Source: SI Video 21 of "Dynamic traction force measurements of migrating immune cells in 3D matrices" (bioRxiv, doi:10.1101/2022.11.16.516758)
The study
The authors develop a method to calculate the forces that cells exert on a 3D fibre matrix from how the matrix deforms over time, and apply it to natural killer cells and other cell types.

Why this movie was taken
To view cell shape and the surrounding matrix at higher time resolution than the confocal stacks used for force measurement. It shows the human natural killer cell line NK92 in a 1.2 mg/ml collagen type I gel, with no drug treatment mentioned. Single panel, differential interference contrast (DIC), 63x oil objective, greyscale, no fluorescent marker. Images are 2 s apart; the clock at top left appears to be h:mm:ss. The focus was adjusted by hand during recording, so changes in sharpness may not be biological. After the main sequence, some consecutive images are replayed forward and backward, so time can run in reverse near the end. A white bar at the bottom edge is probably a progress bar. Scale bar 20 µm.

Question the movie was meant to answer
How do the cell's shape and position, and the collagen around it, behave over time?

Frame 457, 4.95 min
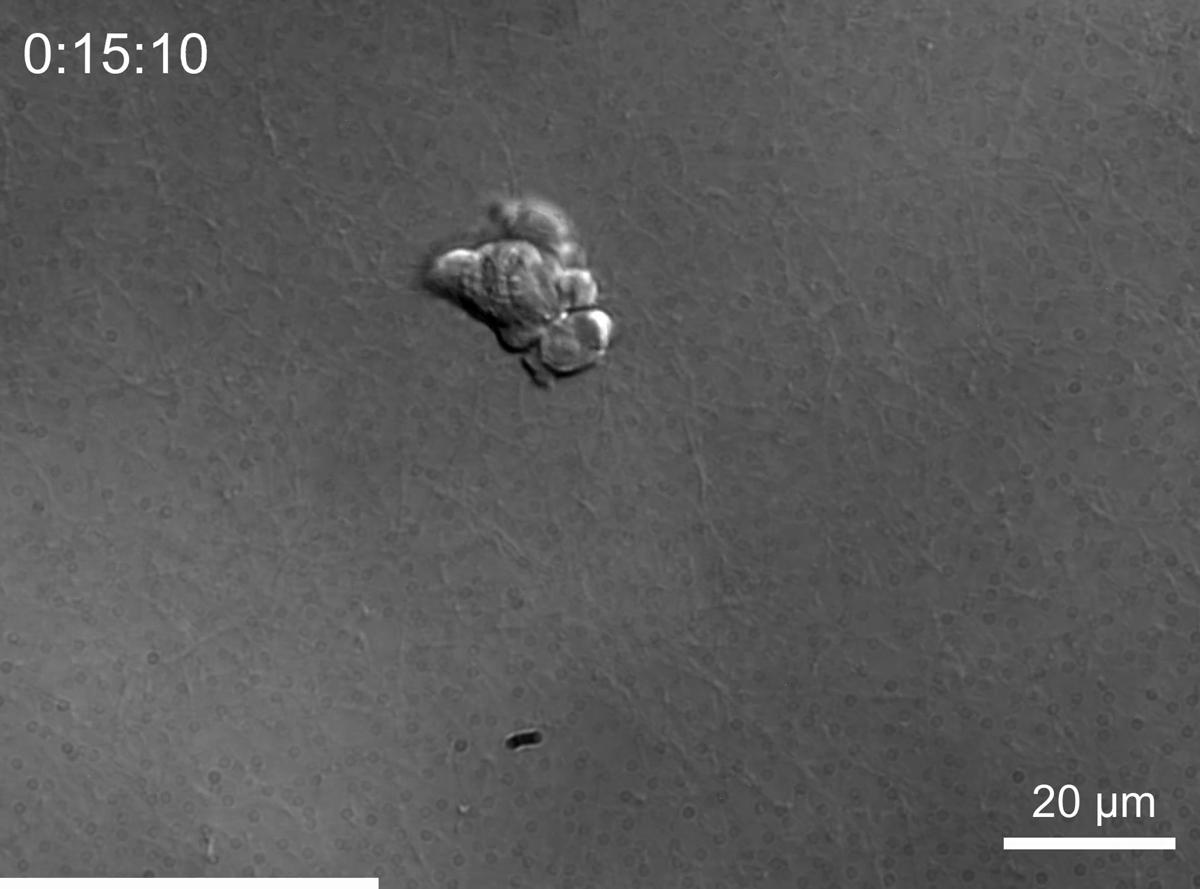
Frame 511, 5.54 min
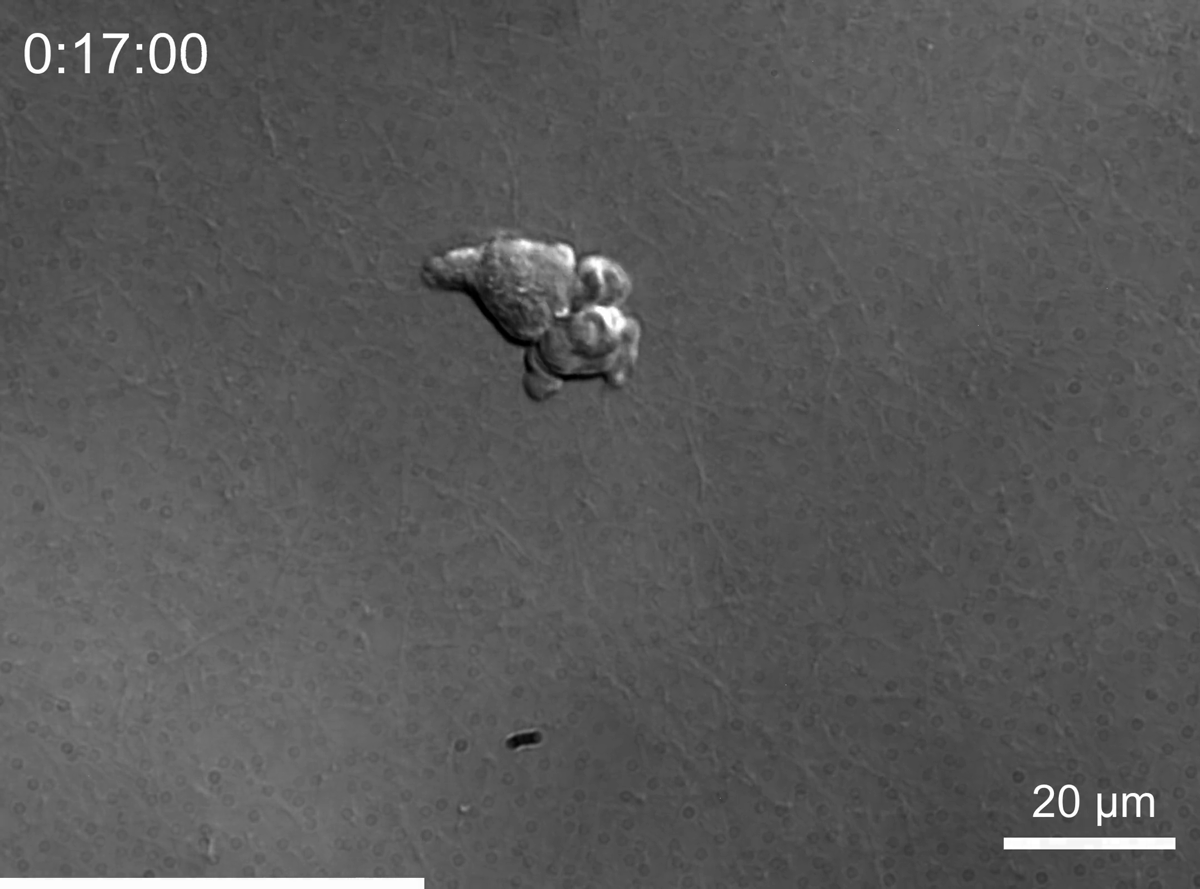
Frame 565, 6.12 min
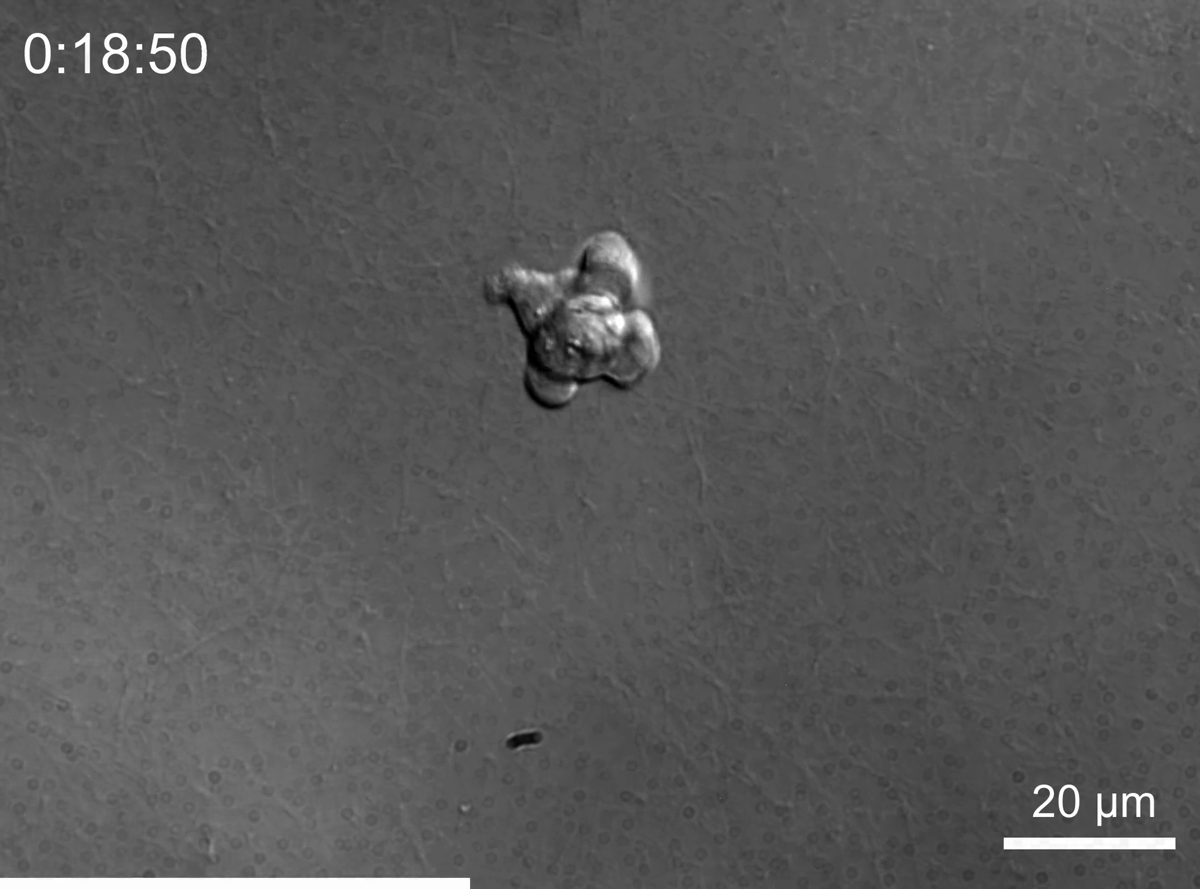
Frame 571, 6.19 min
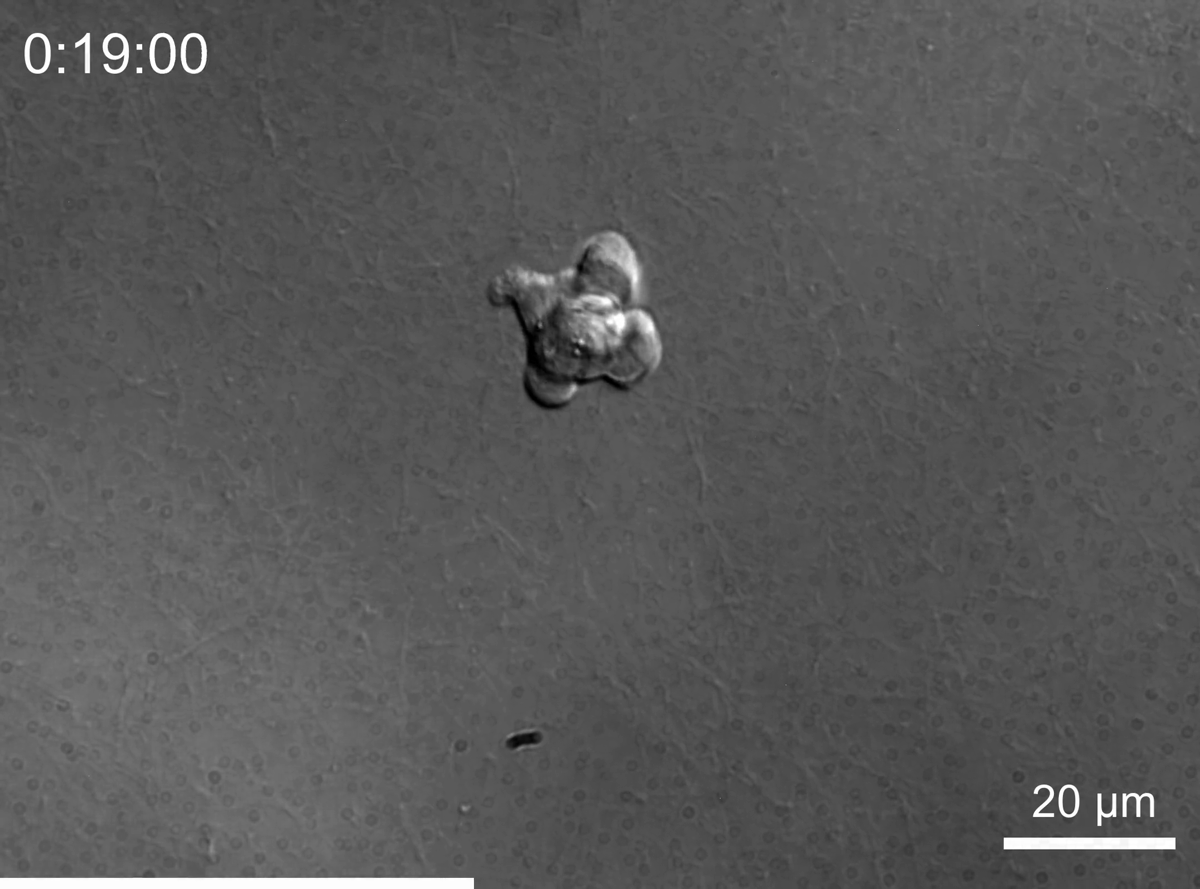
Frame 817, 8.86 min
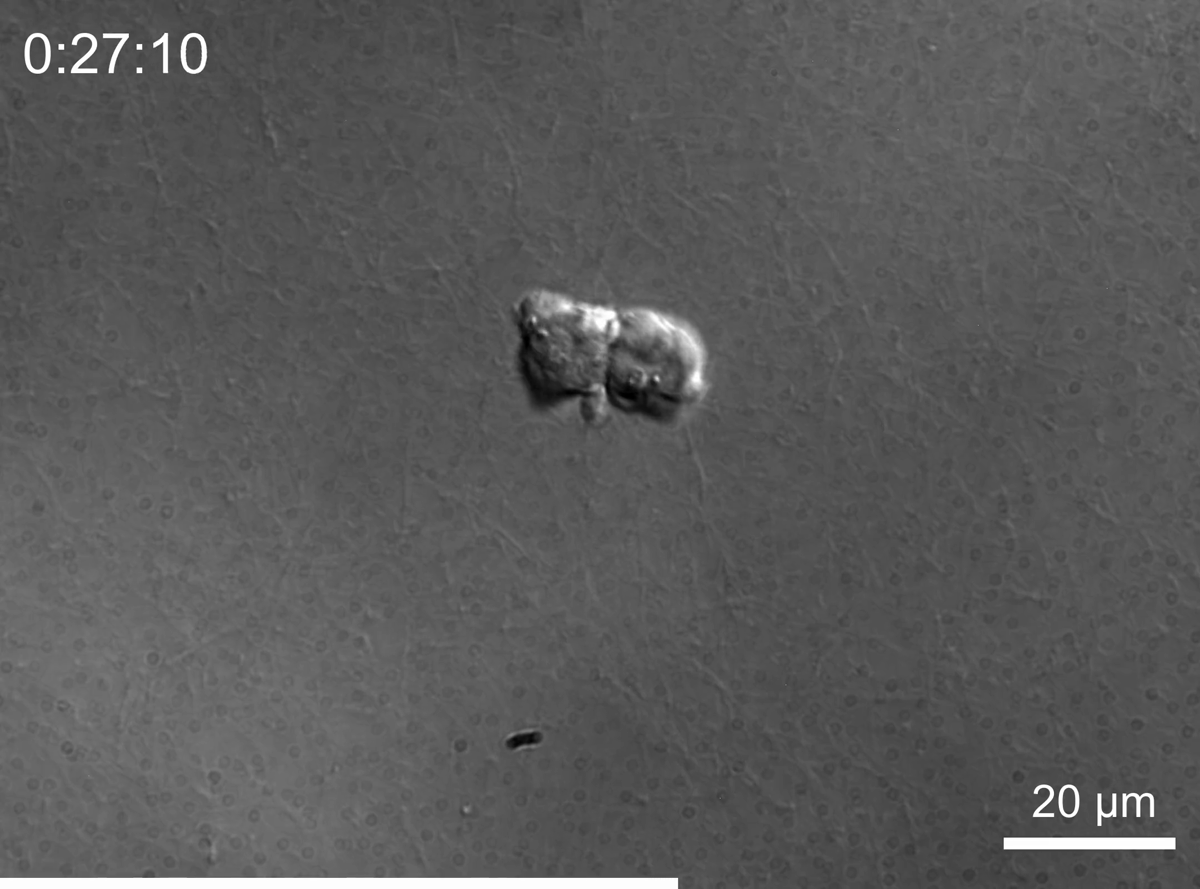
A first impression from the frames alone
Rear fibrils spring back just as the tail speeds up, while the front keeps its load. Fibrils held about 0.14 µm forward at 18:00 return to within 0.02 µm by 18:20, and the tail tip goes from about 2 to over 5 µm/min, while collagen ahead stays drawn in. This looks like one rear attachment or hooked fibre releasing within about 20 s, with front and rear grips controlled separately. Load-bearing rear adhesion is not what a purely wedging amoeboid cell needs.

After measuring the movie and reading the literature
Collagen behind a killer cell relaxes first
In one pulling episode of one natural killer cell, the collagen behind the tail relaxed gradually over about two minutes while the collagen above and ahead stayed pulled in longer, but a spring-back of the rear collagen did not accompany the cell's other fast tail movements.

The general form of the claim fails. If losing rear grip is what lets the tail speed up, the two should go together elsewhere in the movie. They do so in 1 of 12 fast-tail intervals, the named one, while rear recoil also appears in 6 of 67 slower intervals (at least 2 of the 12 are tracker jumps). At 28:00-28:40 a fast tail drags the collagen forward instead. The 2 s timing test, and any test of adhesion, could not be run: decoded frames are 10 s apart and the replay adds none.

The single event is real. An NK92 cell had pulled the collagen behind it forward. Between frames 541 and 551 that block moved back 0.061 µm, against 0.001 ± 0.013 in 72 distant blocks; a second fit gives 0.054. The fibril touching the tail fell from 0.10 µm to zero, and a gap opened between it and the tail. Tail speed rose from about 2-3 to 5-7 µm/min in the same 10 s interval.

It is not a snap. The rear block stood at 0.19 µm at 16:30 and had lost about three quarters by 18:00. The named frames show the end of two minutes of unloading, and the last step is partly sideways.

The front is mixed. Upper-front collagen stayed drawn in until about 20:40, then moved out by 0.15-0.22 µm. A block at the front edge moved out by 0.038 µm at 18:20-18:40, and the west sector relaxed again after 20:20. So rear-before-front order is seen in one episode of one cell, for part of the front. A general fall in contractility remains possible; in SI Videos 20 and 24 both poles relax within a minute. None of five other NK92 movies could test the order (steps of 30 s or 1 min).

What holds the tail, adhesion, friction or a hooked fibre, is untested, and 'separately controlled' grips is inference.

Fig. 2f of the source appears to show this cell with lower-left arrows reversing while upper-right arrows stay inward; the text passages found do not discuss it, and SI Figs 5, 6 and 12 do not show it. Rear fibre relaxation after detachment is known in bladder cancer cells in collagen (PMC9098560), and sudden rear recoil in fibroblasts (PMC6414652). What is left as new is small: one NK-cell example at 10 s sampling. The next test is all 2 s frames over many tail retractions, with and without integrin blocking.

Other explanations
(1) Mechanical slip: fibres hooked on or rubbing a rough tail leave gradually. For: gradual unloading, rough tail knob, forward drag at 28:00-28:40 with no snap. Against: nothing here separates it from adhesion. About 0.45 as the kind of hold.
(2) General fall in contractility. For: unloading begins at 16:30; the front also moves out by 0.038 µm at 18:20-18:40; both poles relax within 1 min in SI 20 and 24; west collagen relaxes again after 20:20. Against: NE, N and SW stay drawn in when the rear block is at rest. About 0.3.
(3) Chance coincidence of recoil and tail speed-up. For: 1 of 12 fast, 6 of 67 slow. Against: same 10 s onset, and the touching fibril visibly parts from the tail. About 0.4 for the timing link alone.
(4) Collagen falling back into the emptied pore. Against: the collagen had been displaced forward and was almost at rest by 18:10. About 0.1.
(5) Drift, focus or tail-halo artefact. Against: far-field null, injection, two fits, patches >3 µm from the tail, no drop in image correlation at these frames. The touching fibril's value may be partly biased by the tail edge. About 0.05.

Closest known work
Nearest: PMC9098560 (opened at passages): bladder cancer cells in 0.95 mg/ml collagen; fibres at the rear relax after rear detachment, 10 min steps. Same: native collagen, rear relaxation with retraction. Differs: cancer cells, coarse time.
PMC6414652 (opened at passages): fibroblasts and other mesenchymal cells in synthetic fibres; apparent trailing-edge adhesion failure gives sudden recoil and forward jump, needing RGD and actomyosin. Same: rear recoil. Differs: large sudden jumps; here about 0.1 µm, mostly gradual, with no repeated link to speed.
PMC10431918, PMC13694715, PMC3808352 (listing only): leukocyte uropod detachment or retraction; no collagen recoil in the openings shown.
Left as new: a rear-before-front order of collagen unloading in one NK92 cell at 10 s sampling. I did not find it for lymphocytes, but the search covers PMC titles and abstracts only.

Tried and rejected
Timing at 2 s: not possible from the decoded frames or the replay. First tail tracker counted bright fibrils as tail; replaced by dark-rim tracking. Sector scan not tail-referenced; about 6% of sector-intervals show outward steps of at least 0.034 µm. One script failed on a library argument, rerun in a check. The idea that recoil regularly goes with tail speed-up was tested over 79 intervals and rejected. The original 'snap of a fully loaded grip' was rejected.

